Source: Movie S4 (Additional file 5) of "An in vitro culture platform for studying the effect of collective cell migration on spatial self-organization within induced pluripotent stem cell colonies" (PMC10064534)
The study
The authors grow human induced pluripotent stem cells (line 1383D2) as one colony inside a detachable magnetic PDMS ring (internal diameter 2.5 mm) on a laminin-511 fragment coating. They then keep or remove the ring and study how cell behaviour relates to spatial organization and cell fate in the colony.

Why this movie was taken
It follows a colony in endodermal induction medium (STEMdiff definitive endoderm kit) after three days of colony formation in pluripotency medium; the ring was removed on day 0. It is phase-contrast time-lapse through a 4x objective, with no fluorescent markers. A single panel shows part of one colony and the cell-free surface outside it; the dashed curve is labelled as the original ring position. The clock is in hours, from 0.0; the caption says day 0 to day 5. The frame interval is not stated. The last frame supplied again reads 0.0, so the end time is unsure. The bar is labelled 200 mm, probably meaning 200 µm; the caption says 1 mm.

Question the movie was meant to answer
How do the colony's shape, edge and interior behave over time once the ring is gone?

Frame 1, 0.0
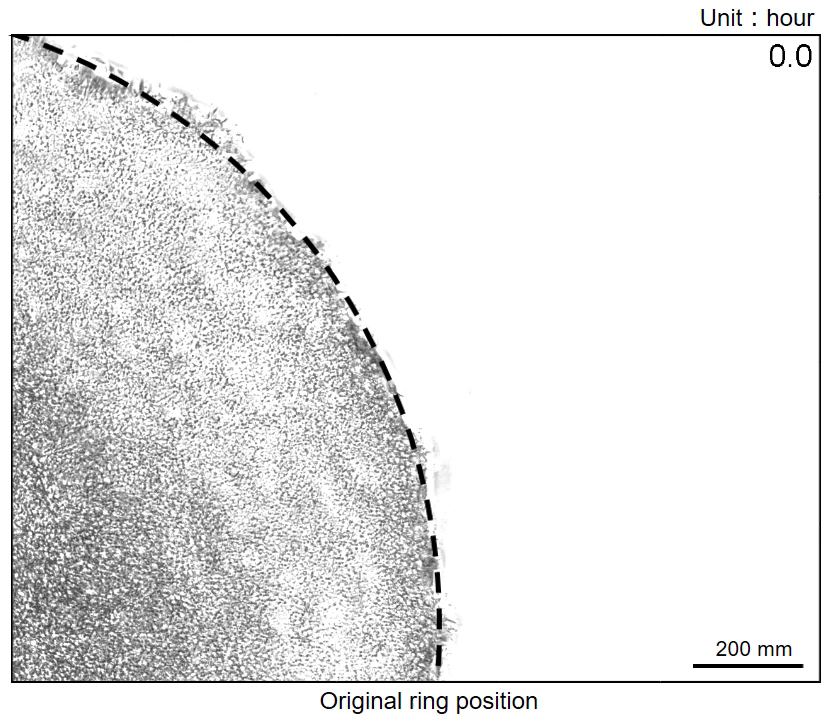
The system is an epithelial sheet of human iPS cells, confined for three days by a ring and now released as endoderm induction begins. In such colonies, E-cadherin junctions coupled to contractile actomyosin bind neighbours together, while integrins, chiefly α6β1, grip the laminin-511 fragment. The ring blocked outward migration, so proliferation could only raise cell density. Removing it gives the rim a free edge, where cells can extend lamellipodia and spread. Meanwhile, definitive endoderm kits generally rely on Activin/Nodal-type signalling, usually with Wnt activation, which in other cultures drives an EMT-like loosening of junctions and greater motility. The movie therefore tests how release and differentiation together reshape the edge and interior; without markers, it cannot show fate directly.

At 0.0 h the colony still keeps the shape the ring imposed: its margin follows the former wall closely, and the surface beyond is essentially cell-free. Small, compact cells form a continuous sheet. Darker texture toward the colony's interior probably reflects tighter packing or thickening, though uneven phase illumination could contribute. Dark patches along the rim may be cells piled against the wall. A few thin fringes lie just outside it, either early protrusions or material that leaked beneath or was disturbed at removal; one frame cannot distinguish these.

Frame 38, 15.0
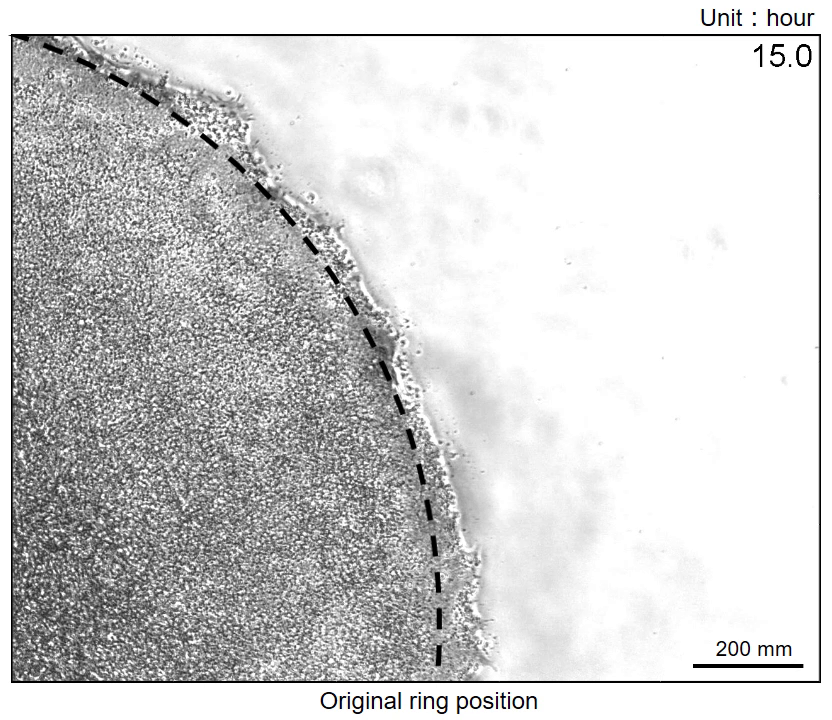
The released rim is now moving outward as a coherent front while the sheet behind it stays intact. By 15 h cells occupy an uneven band beyond the old ring line, up to roughly 80 µm wide if the bar is 200 µm, a slow advance that started within the first few hours. Probably Rac- and Arp2/3-driven protrusion on laminin pulls the edge outward while cadherin junctions keep followers attached; relief of crowding and proliferation could also push. Cells just inside the rim looked stretched toward the free edge at about 7–10 h, which favours transmitted traction, but this alignment is less clear by 15 h.

Small rounded bodies collected along the rim early on, probably loosely attached or dying cells, before a sharper, more continuous margin formed. The broadest lobe grew where a fringe stood at 0 h, so that fringe was probably cellular. No wholesale scattering is visible; the interior's darkening partly tracks changing image contrast.

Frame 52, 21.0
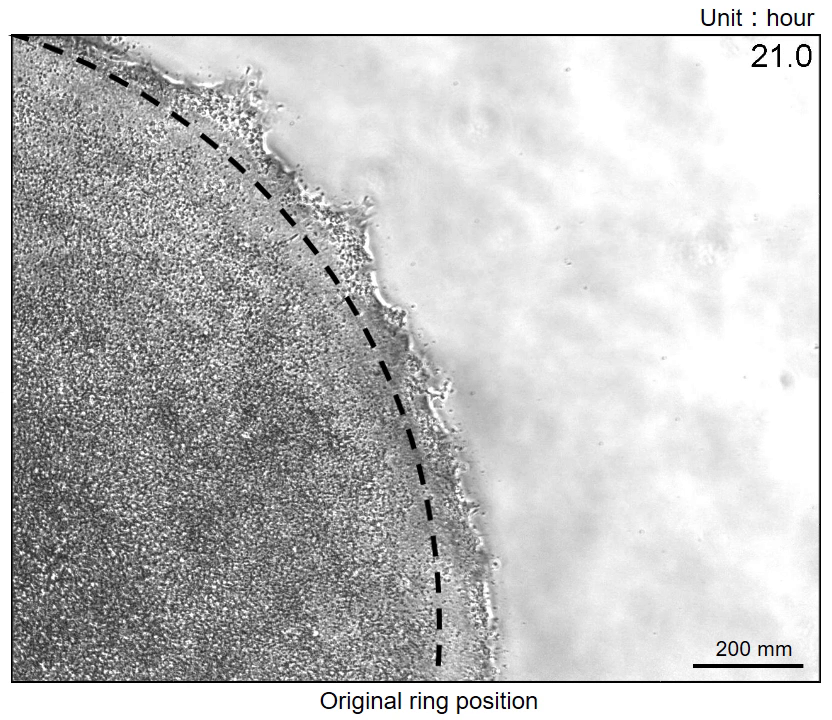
The advancing front is breaking up into multicellular lobes, so the rim no longer moves evenly. A second lobe builds from a ragged protrusion seen at about 16 h, and by 21 h its tip, like that of the older lobe, lies roughly 150 µm beyond the ring line if the bar is 200 µm. Cells at these tips extend irregular, spiky processes, whereas the margins between lobes become smooth, concave and phase-bright. In other epithelia, this pattern reflects leader cells pulling followers through cadherin junctions, with contractile actin cables restraining the intervening edge. That is probable here, although patchy laminin could also favour certain sites.

Just inside the old ring line, a paler, less granular belt becomes clearer, suggesting that cells there are flattening or thinning as the rim advances and supplies the lobes. The deeper interior remains compact and continuous. Any EMT-like loosening has therefore not yet broken cohesion, and release alone could explain the lobes.

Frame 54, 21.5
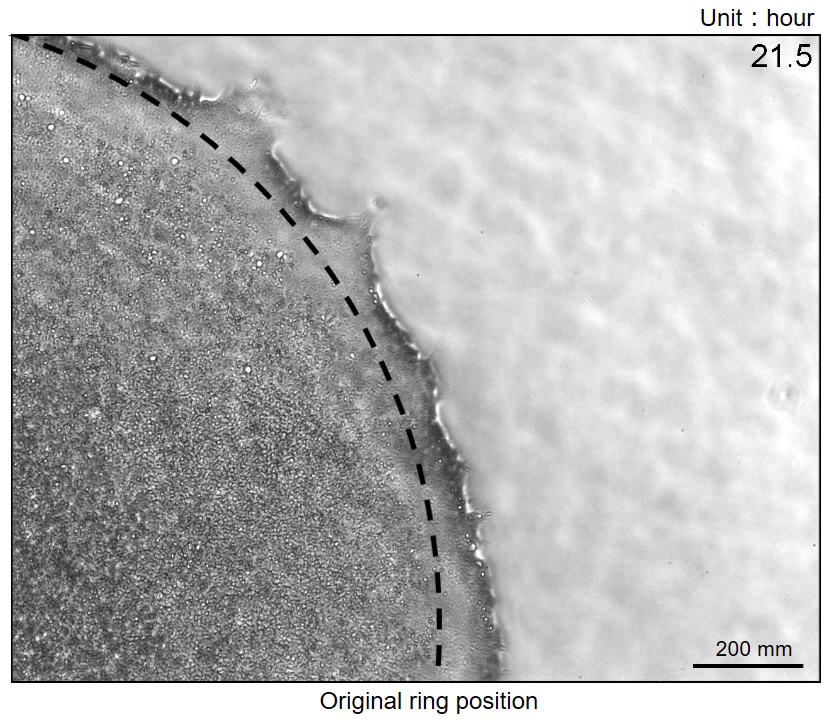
The colony has mostly lost loose material in this half hour rather than moved. The rounded bodies that crusted the rim and lobes are nearly all gone, while both lobe tips stay almost where they were. So sudden a clearing, together with a changed background and contrast, fits a medium change and refocusing better than cell behaviour. Endoderm kits usually call for fresh medium after about a day, with a changed supplement mix, but the frames cannot show its composition.

The exposed rim is a smooth, continuous sheet with phase-bright concave arcs between lobes, so cohesion survived the disturbance. That strengthens the case for a tensioned margin, although actin cables remain inferred. Correction: some of the "spiky processes" at 21 h were probably weakly attached or dying cells, since the ragged clump on the lower rim has disappeared. Scattered bright round bodies remain over the interior; they could be dividing cells or dead cells.

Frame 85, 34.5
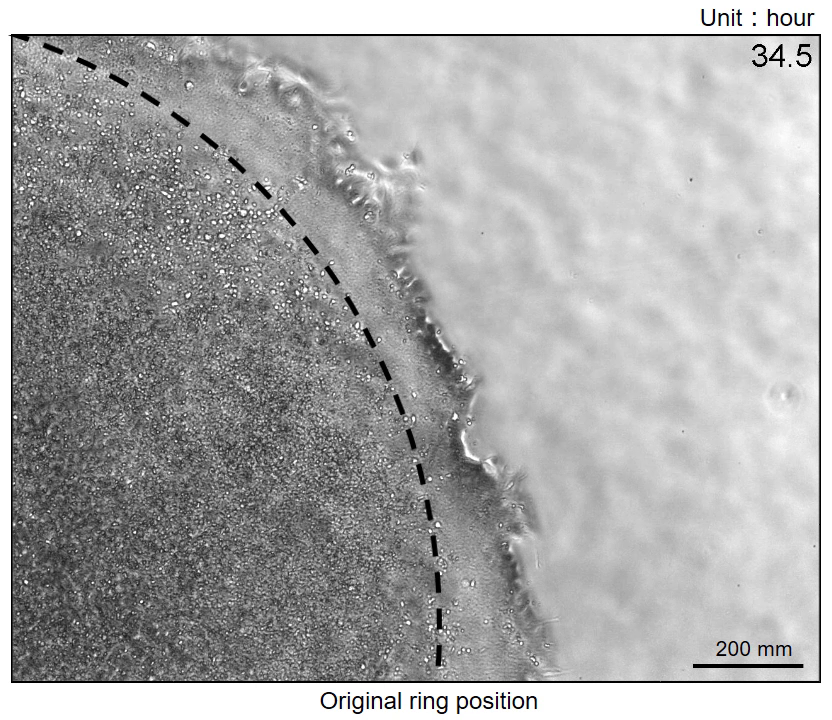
The front is changing from a smooth, tensioned margin to a loosened, actively migrating edge, while the sheet behind it stays continuous. At first only the second lobe's tip reached out, as a forked protrusion; from about 28 to 30 h the bay behind it fills and its phase-bright arc breaks up. By 34.5 h spindly, irregular cells fringe most of the rim, with one smooth arc surviving. The lower rim has gained roughly 75–90 µm, if the bar is 200 µm. Any actin-cable restraint was therefore temporary. The timing fits an EMT-like response to Activin/Wnt-type signals, but without markers this remains a guess, and clear scattering is absent.

Behind the front, a broad, pale, flattened belt spans the ring line. Just inside it, bright round bodies more than double between 21.5 and 25 h, then hold roughly level, and by 34.5 h they are about twice as dense behind the two lobes as along the lower rim. Individual bodies cannot be followed reliably, so a steady number could mean retained dying or extruded cells, successive divisions, or loosened cells settling after the medium change. Dying cells are plausible, since apoptosis is reported in Activin-driven endoderm induction of human iPS cells (PMC4663490).

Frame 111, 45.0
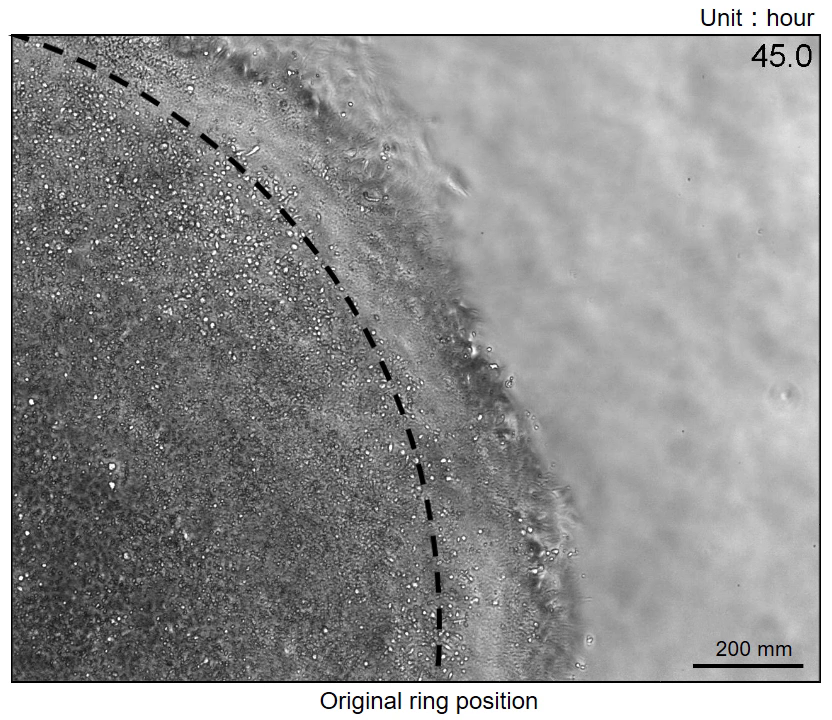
The front has changed from lobes and bays to a broad migratory zone, and it moves outward more evenly. The last smooth phase-bright arc persists at 36 h but is gone by 38 h, its bay filled by irregular, spindly cells. Crawling neighbours probably bridged it, though a contractile cable at a concave edge can also pull a gap closed, so such arcs need not act only as restraints. By 45 h the front has advanced about 60–120 µm, depending on site, if the bar is 200 µm, with the largest gain in the filled bay.

Elongated, forked cells reach ahead of the second lobe around 40–41.5 h, then the front overtakes that site, so followers keep pace. The outer band grows wider and rougher, while the paler belt behind stays continuous. Weakened but retained adhesion would explain this, compatible with a partial EMT-like response; spreading alone remains possible.

Bright round bodies persist near the ring line and appear more widely in the new outgrowth, so turnover or division probably continues there too.

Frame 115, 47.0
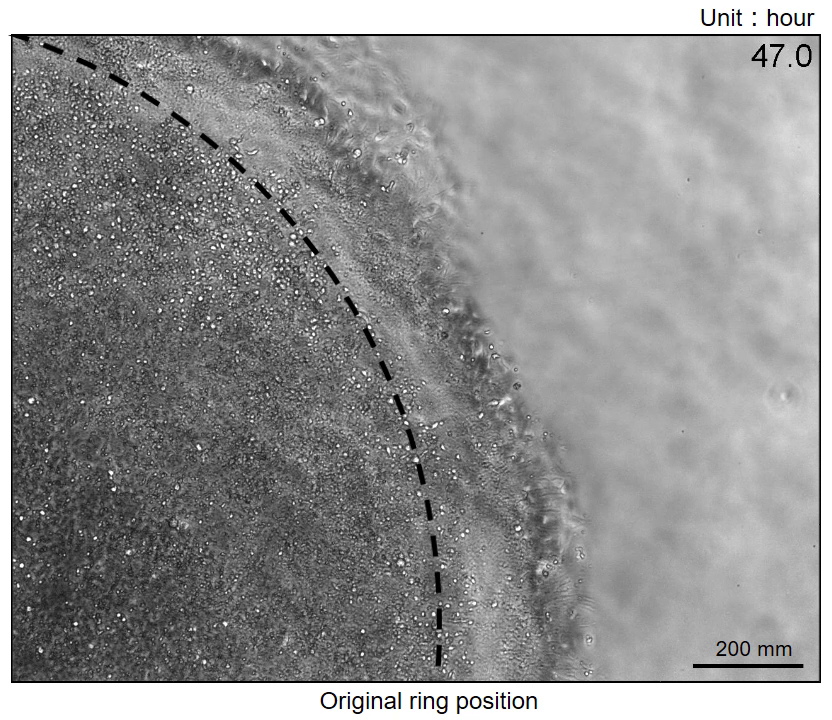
The outer band keeps crawling, but slowly and by turnover of individual protrusions rather than by a surge of the whole sheet. Ahead of the second lobe, a slender, phase-bright process points into free space through 46 h, then is gone by 46.5 h, while neighbouring cells form a broader, ragged, thin fringe there. The process probably retracted or was overtaken; no cell visibly detaches. Net advance is at most a few tens of micrometres and barely detectable elsewhere, if the bar is 200 µm. Such probing and loss is typical of actin-driven protrusions whose integrin adhesions mature only in part, with retained cell–cell adhesion probably limiting escape.

Small rounded clusters appear and shift within this fringe, so some cells may be rounding to divide or losing adhesion. Bright bodies still crowd the area inside the ring line, and one elongated body beside it lasts the full two hours, which suits loose or dying material better than brief mitotic rounding. The paler belt and interior remain continuous.

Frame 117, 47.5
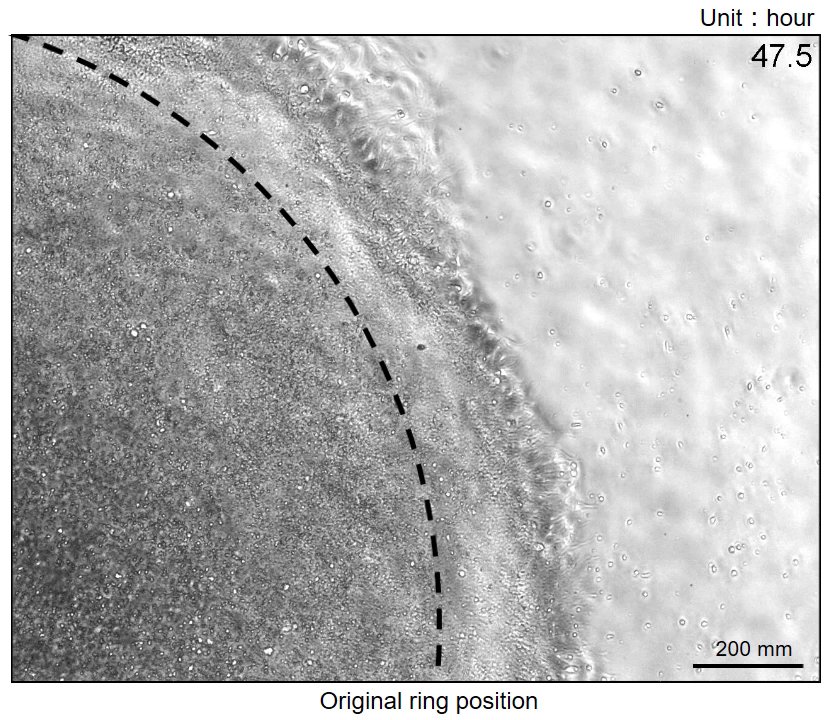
The colony has shed its loose cells while the attached sheet has hardly moved. In half an hour the bright bodies crowding the area inside the ring line fall by about two thirds, and many small round or oval bodies now dot the formerly bare surface, some hundreds of micrometres from the front if the bar is 200 µm. Crawling cells could not scatter that far so fast, so this is not EMT-like dispersal. As at 21.5 h, the sudden change in background fits a medium exchange, which probably dislodged weakly held dead or dying cells and redistributed some of them; whether any are viable is unclear.

Most of the bright bodies, then, were probably not firmly attached mitotic cells, although refocusing hides some. Their number had risen in the first hours after the previous exchange and then stayed nearly level, with slow growth only behind the lobes, so it reflects settling and holding between feeds more than a rising death rate. The front survives the disturbance as a continuous band, with radially drawn-out cells and a few thin processes reaching outward. These look sharper partly because contrast improved, so they need not be new.

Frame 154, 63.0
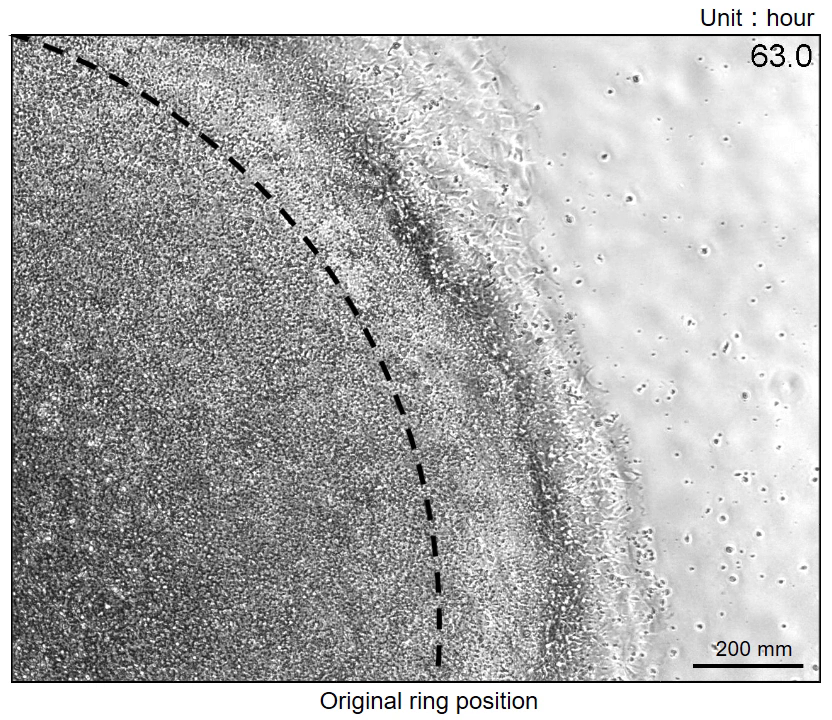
The outgrowth is splitting into a loose, thin vanguard and a denser ridge behind it. The split starts ahead of the second lobe, where spindly cells already form a thin, pale layer at 47.5–50 h; along the lower rim stout, radially pointed cells still fringe a compact margin then, and a thin layer extends ahead of it from about 55–58 h. By 63 h spindly cells with gaps between them fill this outer band. The rim has gained roughly 100–130 µm, and up to about 150 µm ahead of the second lobe, if the bar is 200 µm. The dark ridge, studded with bright rounded cells, stays close to the 47.5 h front along the lower rim and about 100 µm behind it at the second lobe. So the edge cells probably moved out faster than the packed cells behind could follow.

This is the clearest sign yet of weakened cell–cell contacts, consistent with the partial EMT-like state seen in other endoderm inductions, though low density at a free edge could also loosen cells. No mass dispersal occurs.

The interior stays continuous; its coarser grain appears by 50 h, partly from refocusing. Most bodies on the bare surface neither spread nor migrate, supporting dead or dying cells.

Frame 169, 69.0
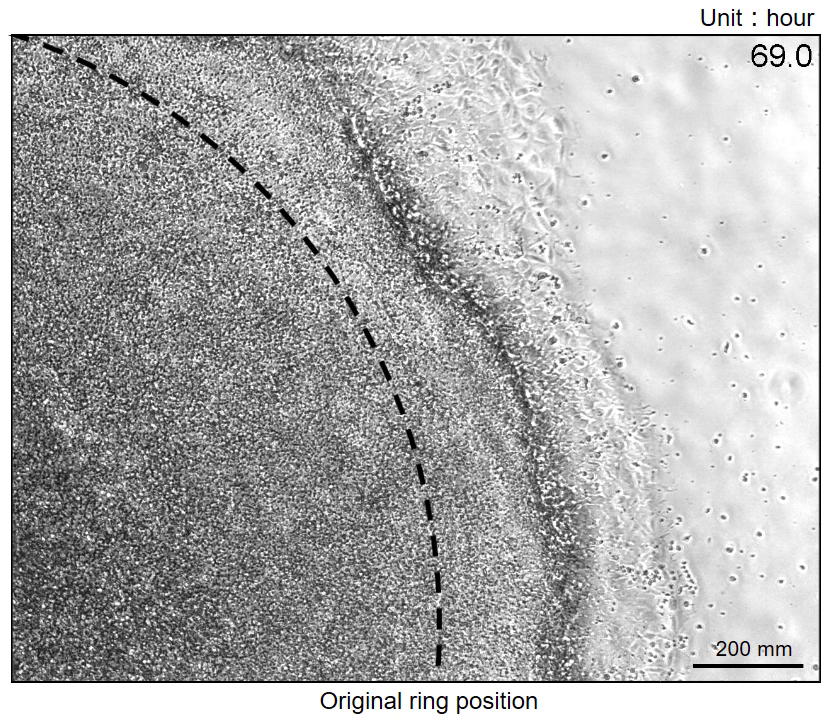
The outer cells keep crawling while the dense sheet behind them holds its place, so the division between the two is sharpening. Over six hours the front gains about 40–60 µm, if the bar is 200 µm, at a fairly steady pace of 7–9 µm/h. The ridge's outer edge moves by no more than about 20 µm anywhere. What was a diffuse dark band becomes a narrow, distinct boundary by about 66–68 h, still studded with bright rounded cells.

The cells ahead must therefore spread over more surface, and they look larger, flatter and more angular. Probably strong cell–cell adhesion and contractility hold the packed sheet back, while edge cells grip the substrate more and their neighbours less; pile-up of dividing or dying cells could also thicken the ridge.

A thin, nearly continuous outer contour suggests that some gaps I described at 63 h are spanned by flat lamellae, so separation may be less complete. The interior does not visibly change.

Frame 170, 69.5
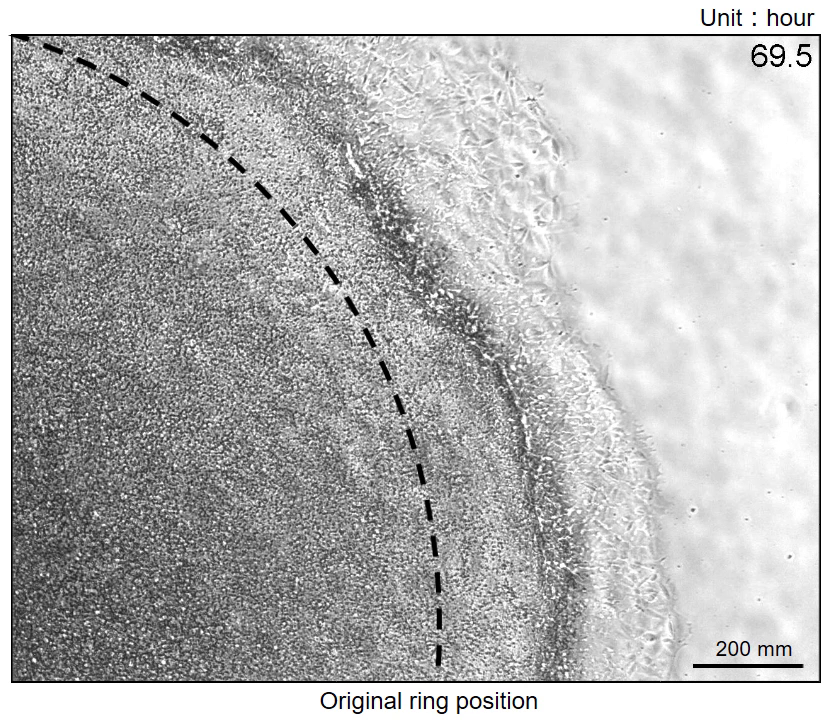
The colony again sheds loose material while its attached architecture hardly changes. Within half an hour, nearly all the bodies dotting the bare surface vanish, as do most of the dark clusters on the outer band. With the altered background, this points to a third medium exchange, after those inferred at 21.5 and 47.5 h. It strengthens the case that those bodies were dead or dying cells without firm adhesion. Small displacements of the ridge and front could come from repositioning, so I read no migration or recoil here.

The cleared outer band is a broad layer of flat, angular cells, many touching, with a nearly unbroken outer contour, so integrin grip and partial cell–cell contact probably both persist. Many bright cells on the ridge also survive, which suggests that they are held within it rather than merely settled there. Sharper bright streaks now trace parts of the ridge, perhaps a fold or the steep lip of a thicker sheet; one was already visible at 69.0 h, so they are probably clarified rather than newly formed.

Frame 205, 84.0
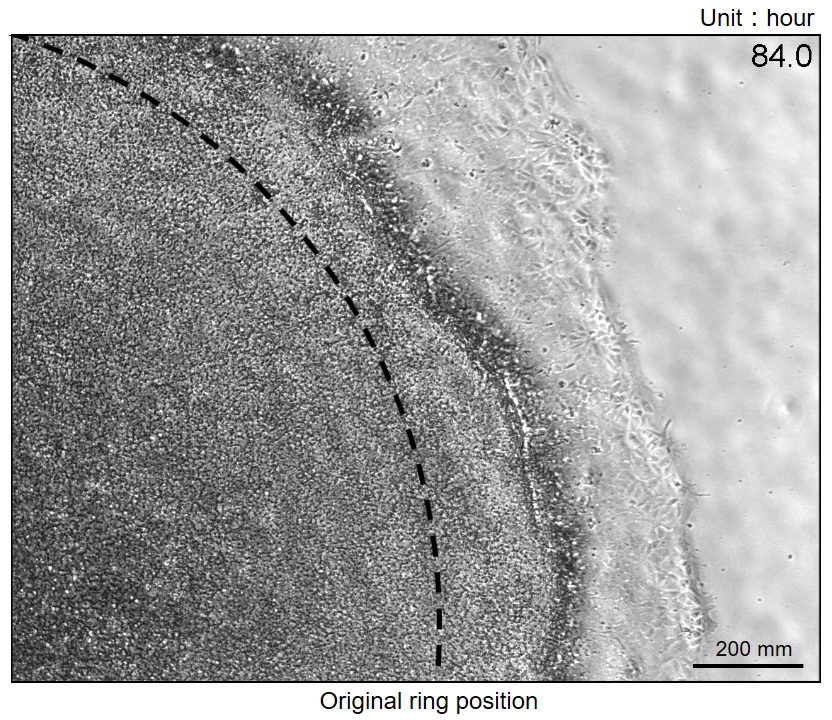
The outgrowth is reorganizing into three zones: the packed sheet ending in its ridge, a very flat intermediate layer, and a cell-crowded leading rim. From about 74 h the angular outlines just outside the ridge fade, and by 84 h that band is smooth, with faint streaks and scattered dark round bodies, while spindly phase-bright cells concentrate at the front. Cells between the stalled ridge and the advancing rim have probably been stretched or have spread thin, which lowers their phase contrast. Others may have crawled outward and left the band sparser; small bare gaps cannot be excluded.

The rim gains only about 40–75 µm, if the bar is 200 µm, so it has slowed to about 3–5 µm/h, perhaps as cells mature their adhesions or run short of followers. The slowing is strongest ahead of the second lobe, where the rim all but stops until about 79 h. The ridge creeps outward by 20 µm or less but gains a sharp outer boundary, with a small bulge and notch between the two lobes' sites by 84 h. Local contraction or curling could produce these, consistent with a thick, cohesive edge. The interior stays continuous.

